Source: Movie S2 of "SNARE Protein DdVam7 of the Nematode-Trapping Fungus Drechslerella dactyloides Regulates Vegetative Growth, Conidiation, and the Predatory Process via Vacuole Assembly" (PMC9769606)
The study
The authors delete DdVam7, the homolog of yeast Vam7, in the fungus Drechslerella dactyloides, put the gene back, and compare growth, spore production, trap formation and trap function between strains. The traps are constricting rings, each made of three ring cells on two stalk cells; the prey is the nematode Caenorhabditis elegans.

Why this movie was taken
It is one of three movies (wild type, complemented strain, deletion mutant) of a nematode meeting a ring. This one shows the complemented strain DdVam7C, the deletion mutant carrying a reintroduced full-length DdVam7 under its native promoter. It is a single-panel light microscopy view of nematode and fungus; no fluorescent marker is described, so the tints should not be read as labels. The text cites these movies with observations 36 h after adding nematodes, but the exact filming time and frame interval are not stated. Scale bar 10 µm; black side bars are not part of the image.

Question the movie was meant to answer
In this strain, how do the ring and the nematode behave when a nematode is in a ring?

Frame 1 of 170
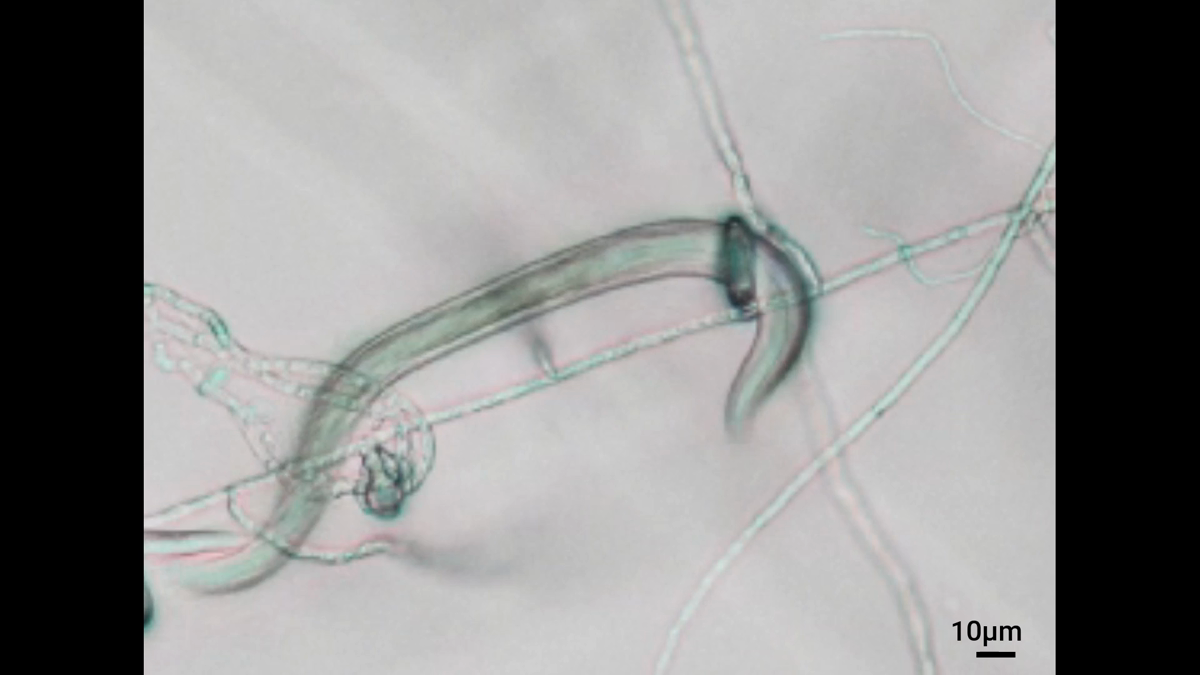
A young C. elegans, probably a larva judging by its slender body, has threaded itself through a constricting ring of Drechslerella dactyloides, and the ring appears not to have closed hard on it yet. The ring is seen nearly edge-on, as a dark band across the body beside the supporting hyphae. The worm's outlines run almost straight up to it without an obvious waist, and its bent, tapering end extends out the other side. The edge-on view hides the lumen, so partial swelling cannot be excluded.

In related work on constricting rings, touch on the inner face triggers signalling, including calcium and G-protein steps. The three ring cells then take up water and inflate inward, usually within a second or less, gripping the prey before hyphae penetrate and digest it. Yeast Vam7 is a SNARE that drives vacuole fusion. Loss of its homolog could plausibly disturb the vacuoles or membrane reserves that such rapid swelling requires, so the complemented strain tests whether restoring DdVam7 restores ring function.

The crumpled, transparent, hypha-associated structure near the worm's far end may be the remains of earlier prey, but this frame cannot establish that. One still image also cannot show whether the worm is struggling or held.

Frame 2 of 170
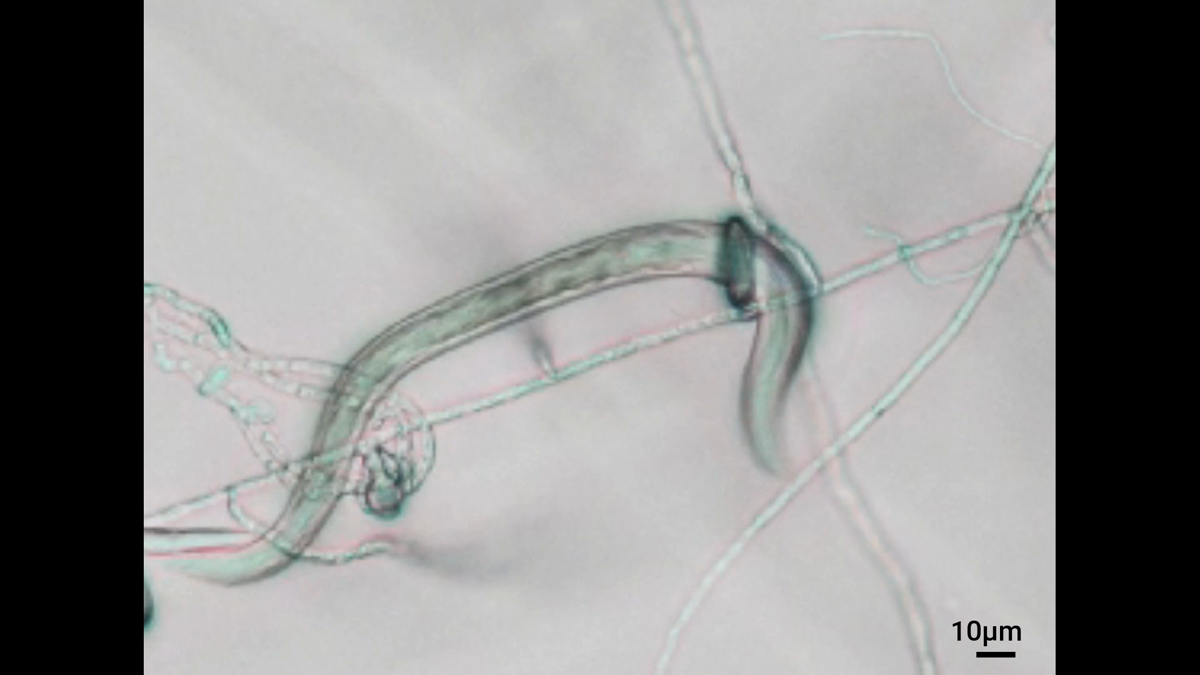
The worm is alive and actively moving inside the ring. The short, tapering end beyond the ring has swung from a hook into a gentler S-curve, with its tip now reaching farther from the trap. The long part on the other side flexes only slightly, around its bend near the old hyphal tangle. Body-wall muscles contracting on opposite sides of the body probably drive these bends, so neuromuscular function remains on both sides of the ring.

The ring itself stays in place and shows no obvious inward swelling, and the worm still has no clear waist at the long side's entry. The fungal support is therefore resisting the movement, but this does not distinguish a closed grip from an uninflated loop with a snug fit. The tip's greater reach could mean that the worm slid forward slightly, or simply that a bent end straightened or came into the focal plane; the far end gives no clear sign of matching travel.

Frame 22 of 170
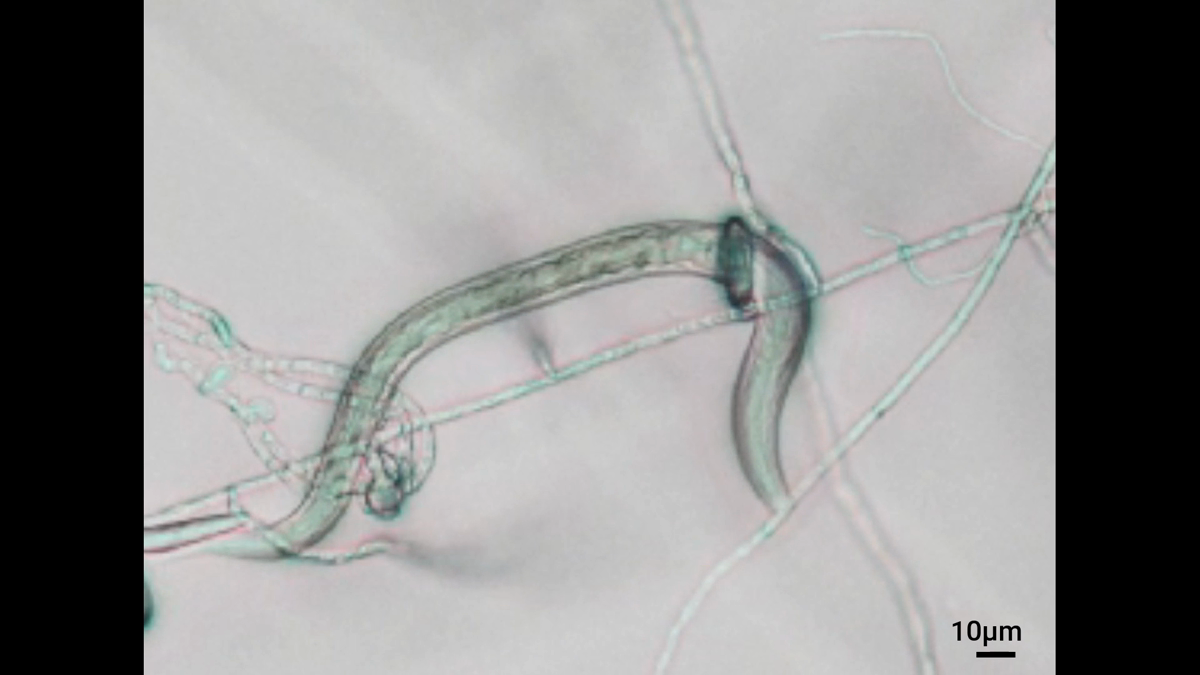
The worm is probably pushing farther through the ring, so the trap seems to confine it without yet gripping it firmly. The short end now reaches about 10 µm farther from the ring and looks thicker along its length, while the opposite end draws inward and straightens near the old hyphal tangle. This paired shift provides the matching travel that was missing earlier and favours sliding over a simple change of bend, although focus and curvature could still account for part of it.

The push probably comes from body-wall muscle bending both sides of the animal, with the ring's attachment to the hyphae acting as a fixed point. The ring cells show no obvious inward swelling and the worm still has no waist where it enters. Contact has therefore not produced visible closure so far. The ring may be untriggered, or any swelling may be too slight to see edge-on, so this is not yet evidence of a functional defect.

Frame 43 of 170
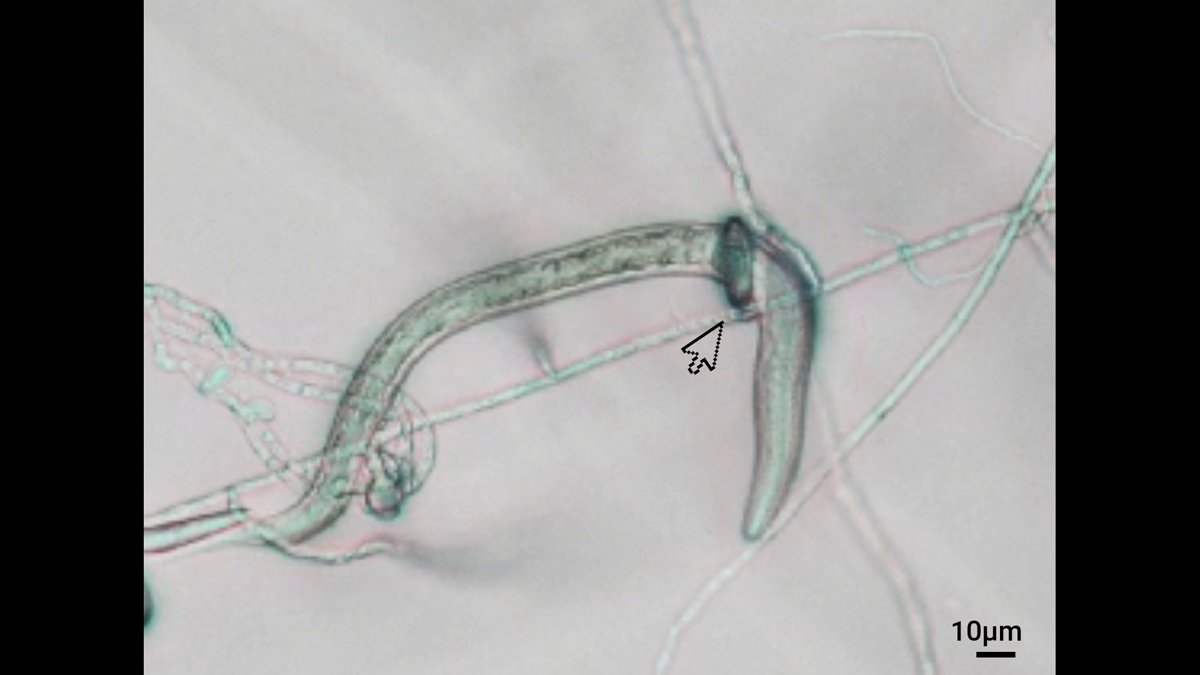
The worm keeps trying to work through the ring, and the ring still does not stop it. Its free end alternates between an S-curve and a straighter posture, then straightens fully and swings to the opposite side, as expected from body-wall muscles shortening alternately on the dorsal and ventral sides. That end is probably the head: it has a blunt tip and a pale central line, possibly the pharynx, while the granular, gut-like tissue lies on the other side of the ring.

The tip ends several micrometres farther out, and the granular tissue now appears closer to the ring, supporting a little forward slip. The travel is not smooth, though, and straightening explains part of it. The worm is therefore advancing slowly at best, perhaps slowed by a snug lumen or the sharp bend just beyond it.

The ring cells show no clear inflation and the body no new waist, so repeated rubbing has not yet produced visible closure.

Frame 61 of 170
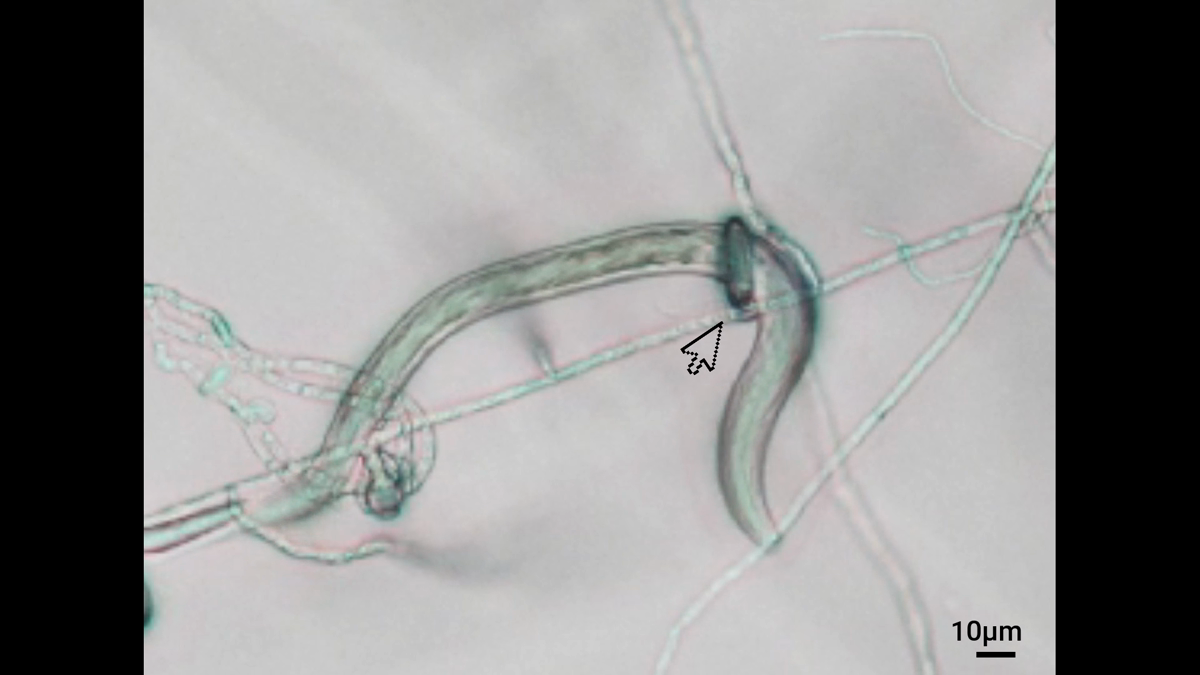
The worm has made another bending stroke and has probably gained a few more micrometres through the ring. Its presumed head end stays nearly straight at first, then curls into a deep S-curve, as expected when body-wall muscles shorten on opposite sides in neighbouring regions. The tip still reaches about as far from the ring, beside the crossing hypha, even though the body now follows a more curved path. Roughly 5 µm more body therefore seems to lie beyond the ring, which straightening cannot explain, unlike in the previous interval, although tilt out of the focal plane still could.

The rear part straightens and shifts inward near the old hyphal tangle, as it would if drawn along. The ring holds its position and outline, with no visible swelling or new waist in the worm. It therefore still behaves more like a snug, fixed loop than a tightening grip, and the edge-on view leaves slight inflation undecided.

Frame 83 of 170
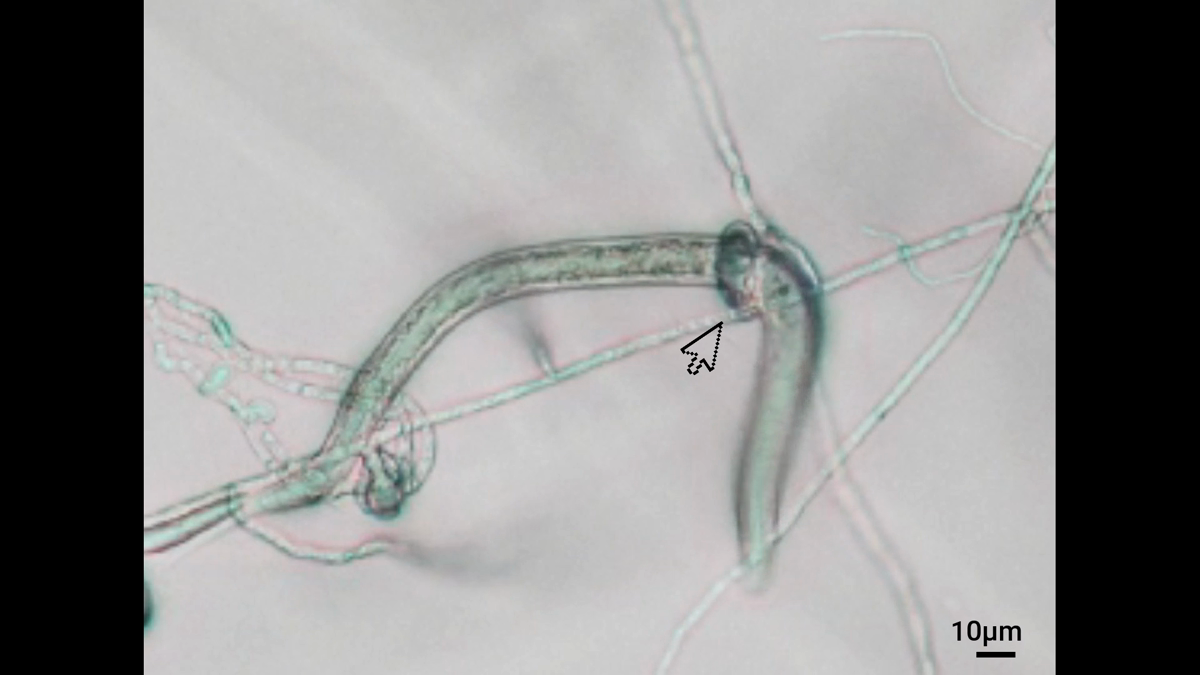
The ring cells have most likely begun to inflate inward around the worm. The worm first slides several micrometres farther: its tip passes the crossing hypha while the S-curve persists, and dark granules, perhaps gut, appear just beyond the ring at about frame 66. From then on the ring changes shape step by step. The narrow, nearly edge-on band widens by about a quarter, from roughly 9 to 11 µm, and its crown becomes a rounded, double-contoured dome, as expected of a swollen cell with a visible wall.

At the same time the entering body drops about 3 µm, opening a cell-thick space between the worm and the crown it had almost touched, although the worm's own bending could add to that shift. The supporting hypha and the ring's base do not move. The granules stop advancing by about frame 78, and only afterwards does the presumed head end swing straight, so that swing did not cause the change. A tilt on the stalk could widen the band too, but it explains the rounded cell outlines less well. The wild-type movie shows the same change from thin band to rounded cells.

The cells are probably taking up water. In related work, enlarged vacuoles fill inflated ring cells (PMC10651832). A firm grip is not yet proven: the entering body shows no waist outside the ring, and without a frame interval the speed cannot be compared with normal closure.

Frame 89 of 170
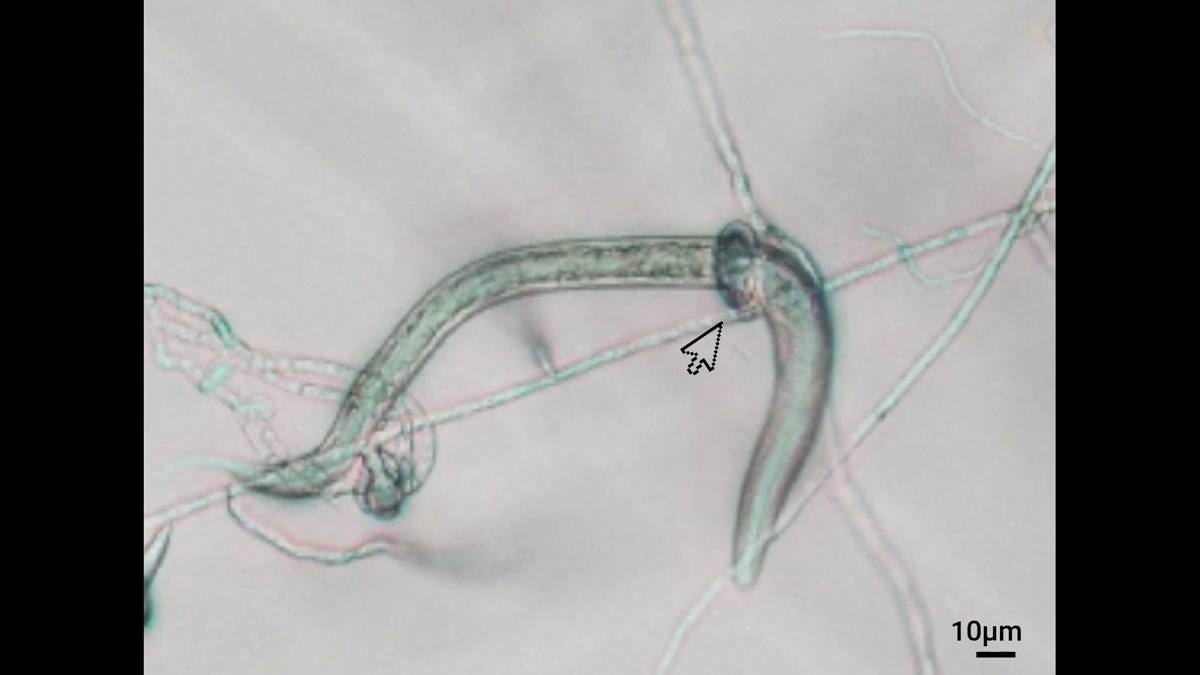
The ring holds its new rounded shape while the worm keeps moving, which favours swollen ring cells over a passing tilt. The domed crown and cell-like outlines stay in place as the presumed head end bows into a shallow S-curve and comes into focus. A ring merely twisted by the worm's pull would be expected to shift with this stroke, although a stable rotation on the stalk cannot be excluded.

Forward progress has stopped for now. The tip reaches about the same distance, and the dark granules just beyond the ring stay within about a micrometre, so the new posture comes from bending alone.

Something also changes abruptly near the opposite end: a dark-edged band along the hypha disappears, and the worm's thin tail becomes visible as a faint whip. The band had lain apart from the worm's own tapering rear since the start and did not draw inward as the worm slid forward. It was therefore probably a neighbouring nematode's tapered end that moved away, although a film of water along the hypha is possible.

Body-wall muscle still works, at least on the head side. The entering body remains full width outside the ring, so how deeply the ring cells press into it is hidden; the worm may also be resting between pushes.

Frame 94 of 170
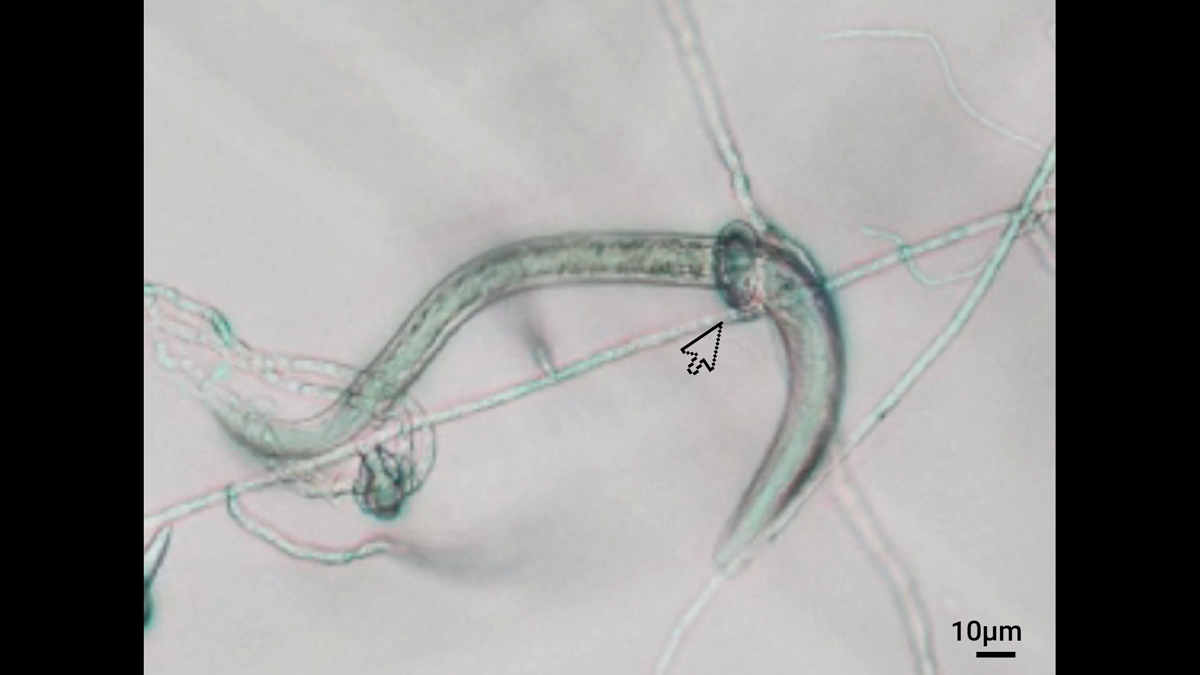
The worm is now bending on both sides of the ring without net travel, as expected if the ring is holding it. The presumed head end turns gradually from a shallow S into a C-shaped arc. The tail side then moves more abruptly: the rear body bows, and the tail lifts off the hypha and sweeps across it, blurred by motion or loss of focus. The crest of the rear bend also shifts about 6 µm toward the tail. In C. elegans a bend that travels from head to tail normally drives the animal forward, so the worm is probably still trying to crawl ahead. Body-wall muscle and its nerve supply therefore still work behind the ring, and any compression has not paralysed the rear.

The dark granules just beyond the ring stay beside it, and the rounded ring cells keep their place despite the strokes on both sides. That strengthens the case for stable swelling over rotation by drag. The entering body is still nearly full width just outside the ring, so a sharp bend catching on the ring could add to the hold.

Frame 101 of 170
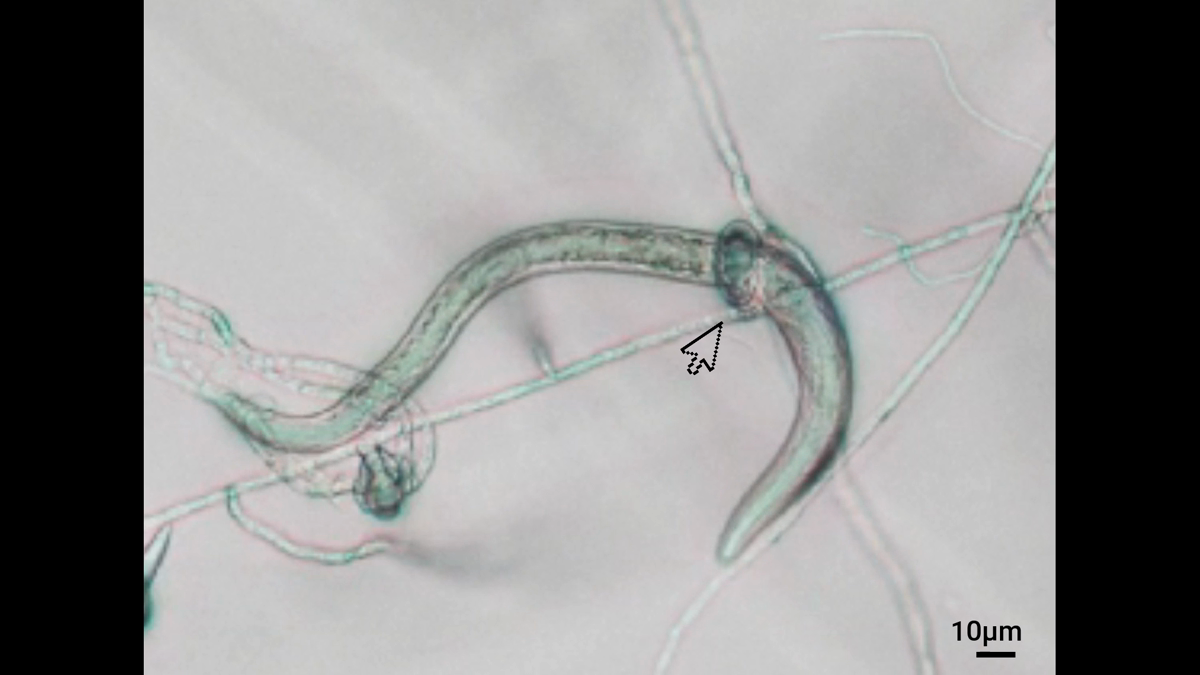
The worm is still straining against the ring without getting through. Its head side bows a little farther outward into a deeper C, while its tip stays in nearly the same place. The rear bend continues toward the tail by about 12 µm, and its crest rises about 3 µm. This extends the tailward bend seen just before and still fits an attempt to crawl forward. With the tip and the dark granules beside the ring nearly stationary, the effort goes into bending rather than travel.

The head tip and tail both come into sharper view, so part of the apparent change is the animal settling into the focal plane.

The ring cells do not shrink back. The cell facing the viewer looks slightly fuller and more evenly rounded, so it may still be swelling a little, although sharper focus or the worm pressing on it from behind could give the same impression. The entering body still lacks a visible waist outside the ring, so a sharp bend may contribute to the hold.

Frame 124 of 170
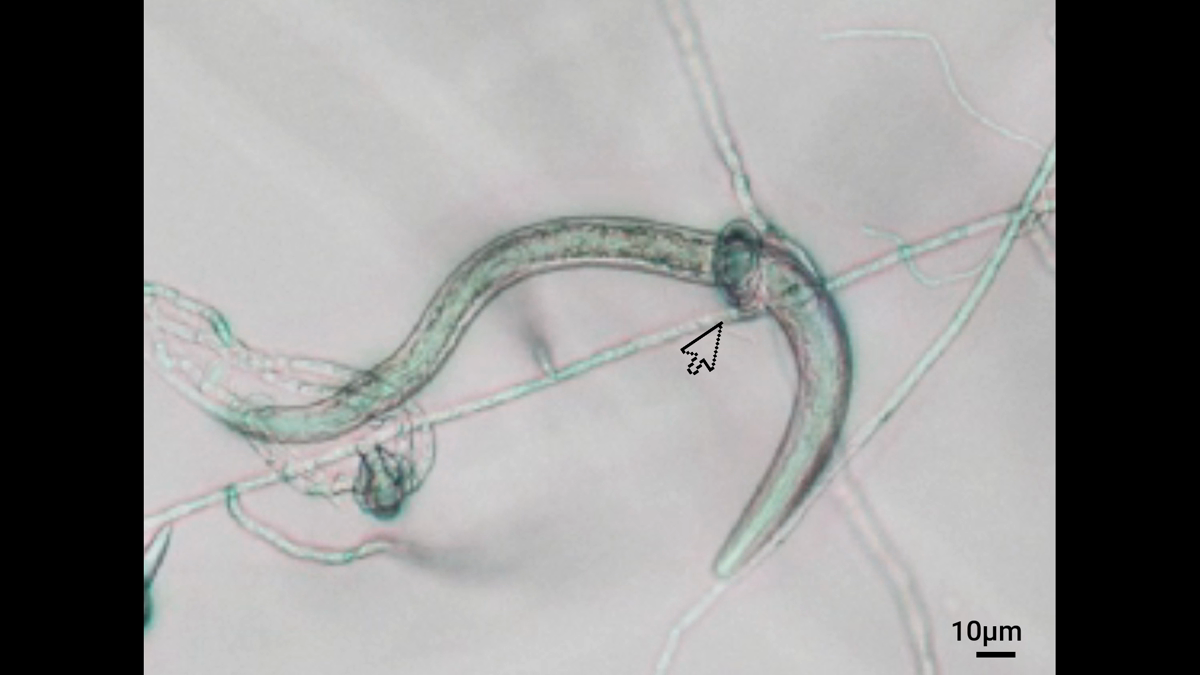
The worm is still alive in the ring but is now pushing weakly, and most of this interval is a near-standstill. The presumed head end holds its C-shaped arc almost unchanged, then its tip extends by roughly 2.5 µm late on. The dark granules beside the ring advance by less than a micrometre at that moment, so the head end is mostly straightening rather than slipping through. On the tail side, the rear body shifts more gradually and its trough at the hyphal tangle becomes about 2 µm shallower. Small changes in body-wall muscle tension probably produce both shifts.

The ring cell facing the viewer continues to fill out slightly: its edge on the exit side creeps about a micrometre toward the presumed head. This could be slow late swelling after the main shape change, or the worm's straightening body displacing or refocusing it. The ring does not relax.

The entering body remains nearly full width outside the ring. The reduced movement could come from sustained confinement or fatigue. It could also be active quiescence, which touch-sensing neurons help to trigger in C. elegans caught by the adhesive traps of a related fungus (PMC12205622). Earlier pauses were followed by renewed bending, so the worm is not yet shown to be immobilized.

